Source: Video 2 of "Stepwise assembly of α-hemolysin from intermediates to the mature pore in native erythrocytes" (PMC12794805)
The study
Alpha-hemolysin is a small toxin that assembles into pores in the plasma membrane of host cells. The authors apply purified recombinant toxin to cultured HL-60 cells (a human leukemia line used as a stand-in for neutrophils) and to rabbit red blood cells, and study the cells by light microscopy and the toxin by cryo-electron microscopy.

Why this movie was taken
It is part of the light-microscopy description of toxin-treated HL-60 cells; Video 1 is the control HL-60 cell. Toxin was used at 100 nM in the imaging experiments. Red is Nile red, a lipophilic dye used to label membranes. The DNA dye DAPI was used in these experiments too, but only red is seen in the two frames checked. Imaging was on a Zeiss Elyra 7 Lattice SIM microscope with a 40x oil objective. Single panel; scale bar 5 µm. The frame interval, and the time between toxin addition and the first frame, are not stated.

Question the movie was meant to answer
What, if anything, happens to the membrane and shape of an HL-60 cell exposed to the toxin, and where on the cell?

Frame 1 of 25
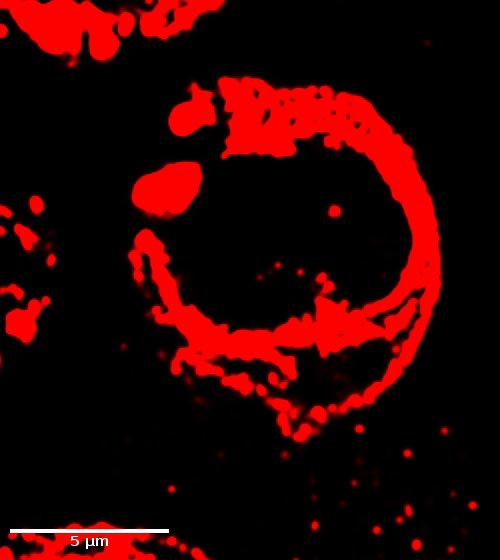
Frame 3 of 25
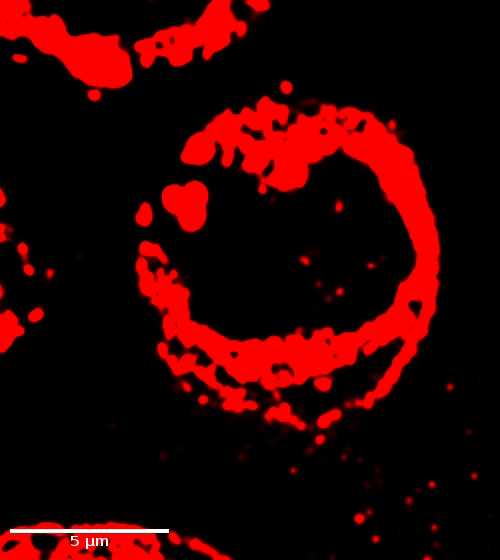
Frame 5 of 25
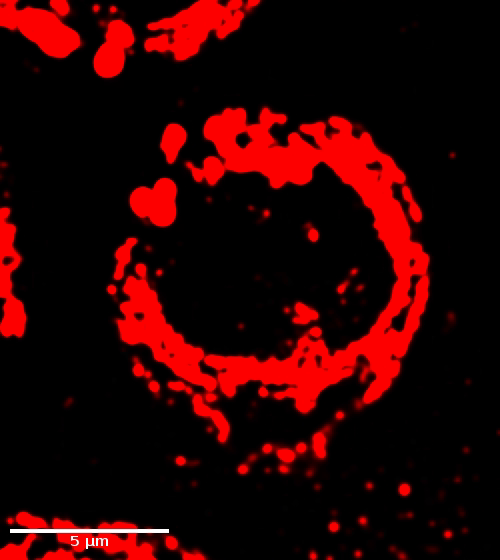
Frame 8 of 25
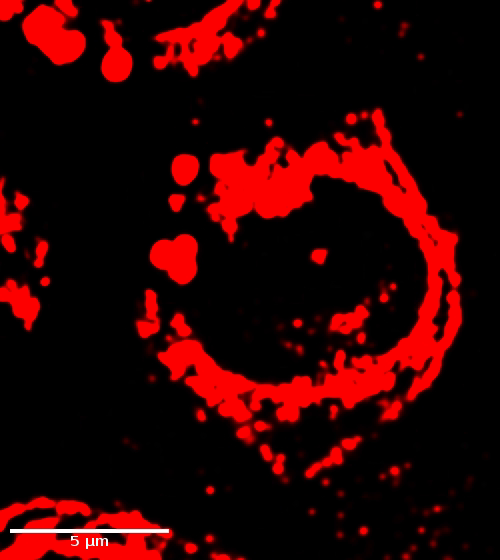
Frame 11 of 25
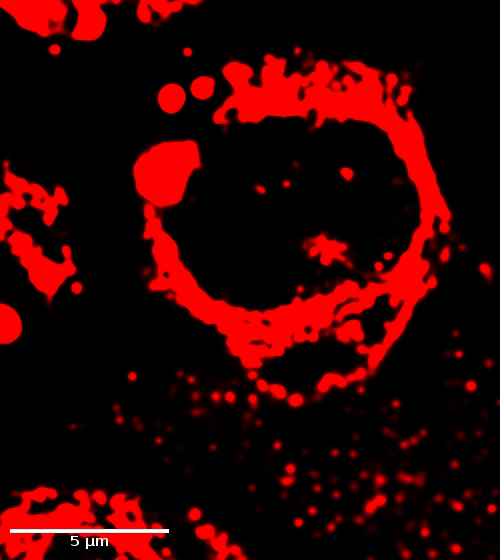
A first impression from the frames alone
Membrane disruption is confined to one pole: a bead-bounded protrusion recurs over a largely continuous organelle layer. Seen: a dye-poor pocket bounded by a thin or beaded lipid line appears at frames 1-6, 11-13, 15-16, 19-21 and 23, and is weak or absent at 9-10, 18 and 24-25. The organelle layer beneath stays mostly continuous and the cell does not swell. Known: pore-forming toxins can cause blebbing and vesicle shedding through Ca2+ entry. Inference: injury or repair is polarised, with the outer membrane lifting and partly vesiculating at one pole instead of the cell ballooning. A persistent patchy bleb crossing the optical section is an equal alternative.

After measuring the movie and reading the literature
Toxin-treated leukemia cell bulges from its lower side
In one leukemia cell exposed to a Staphylococcus toxin, a thin beaded bulge is seen on the lower side in 14 of 20 distinct frames, but thin membrane also comes away elsewhere, the authors already point to this bulge, and whether the toxin caused it or damage is really one-sided was not tested.

The claim that membrane disruption is polarised needs z-stacks, pre-toxin frames, more cells and a toxin or repair marker. None exists here, and the claim of confinement to one pole came out against the pixels.

What is seen, in one treated HL-60 cell, is a thick Nile-red layer round a dark interior and, outside its lower flank, a thin or beaded line enclosing a dye-poor pocket. It is visible by eye in 14 of 20 distinct frames. Thin material just outside the layer is densest in the two lower sectors, and exceeds the debris farther out (median 0.19 against 0.05). The layer keeps an area of 63-73 um2, so the layer does not swell.

Several measurements cut against a single pole. Detached segments over 1 um appear at the lower left, top and right as well. Taking the farthest detached segment in each usable frame, only 11 of 18 point to 60-120 degrees; others point to the lower right, where debris is dense. A sector-coverage measure showed no clear lower dominance, though it was contaminated. The tight 85-103 degree range of hand-marked tips came from lower-flank crops and is partly selection. 'Biased to the lower side' survives; 'confined' does not.

Identity and cause are inferred. Fig. 1A, apparently this cell at 5 min, shows a faint DAPI rim inside the ring, so the interior is nucleus and the outer line is most simply plasma membrane. Blebbing and vesiculation is my best explanation (about 60%). A fixed bleb crossing the section is the main rival: the cell moves over 2 um between frames 10 and 11. Remnant membrane of a dead cell is another. Bead texture is unreliable, because 11-14% of pixels are clipped and the control rim is beaded.

The one control cell has no protrusion over 1 um in 10 of 10 frames measured. There is no second treated HL-60 movie; one-sided protrusions in some red cells are analogy.

The authors report vesicle protrusions and arrow this one in Fig. 1B, which matches frame 20 by eye. Among papers opened, organelle-free blebs after streptolysin O (PMC3931818) and blebbing and shedding after pore-forming toxins (PMC6420883) are closest. What is left is a preferred side in one cell, too little to carry a new claim.

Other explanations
1. A persistent patchy bleb moving in and out of the section, so recurrence is only sampling (about 22% as sole explanation). For: the cell moves over 2 um between frames 10 and 11 while the lower neighbour hardly moves. Against: layer diameter stays 9-10 um while the shape changes from broad lift to narrow cup.
2. Dead-cell remnant, with residual plasma-membrane fragments round a perinuclear ring (about 12%). For: ring about 9.5 um against 13.3-13.6 um for the whole control cell; segments all round; faded nucleus in Fig. 1A. Against: coherent outlines in 1, 11, 13.
3. Beading from SIM reconstruction and clipping: likely for the bead texture (control rim is beaded too), not for the pocket.
4. Ordinary blebbing, contact or debris unrelated to toxin (about 6%): only one control cell speaks against it.
5. Polarised injury or repair, the first reader's inference: no marker; cannot be separated from the above.

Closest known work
Nearest: PMC12794805 (source; passages and Fig. 1 opened): same cell, same protrusion, arrowed. Left as new: only the lower-side bias and recurrence, in one cell, untested.
PMC3931818 (passages opened): streptolysin O; organelle-free blebs on a thin neck, repaired with annexin. Similar morphology; other toxin and cells, with repair markers.
PMC6420883 (review; passages opened): blebbing and shedding after pore-forming toxins, shedding at damaged sites, including for alpha-toxin; mostly other toxins and cells.
PMC7996177 (passages opened): alpha-toxin in extracellular vesicles from S9 airway cells; same toxin, no bleb site.
PMC6294780: search opening only; not tested.
Romero et al. 2017, cited by the source for leukemic-cell microvesicle shedding: searched for, not found, not read.

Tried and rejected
Largest-inscribed-disc centring failed and was replaced by a circle fit. A check segmentation failed on 16 and 20, and its hull closing swallowed part of the pocket in some frames. A check sector coverage picks up rim roughness and droplets and misses pockets in 1, 3, 13, 20, 21, so it does not serve as a polarity test either way. My earlier phrase 'within about 20 degrees' is withdrawn: it rested on hand-marked tips from lower-flank crops. A z-stack reading of the movie was disfavoured by the constant ring size. Figure-to-frame matches are by eye (figures not in the sandbox).

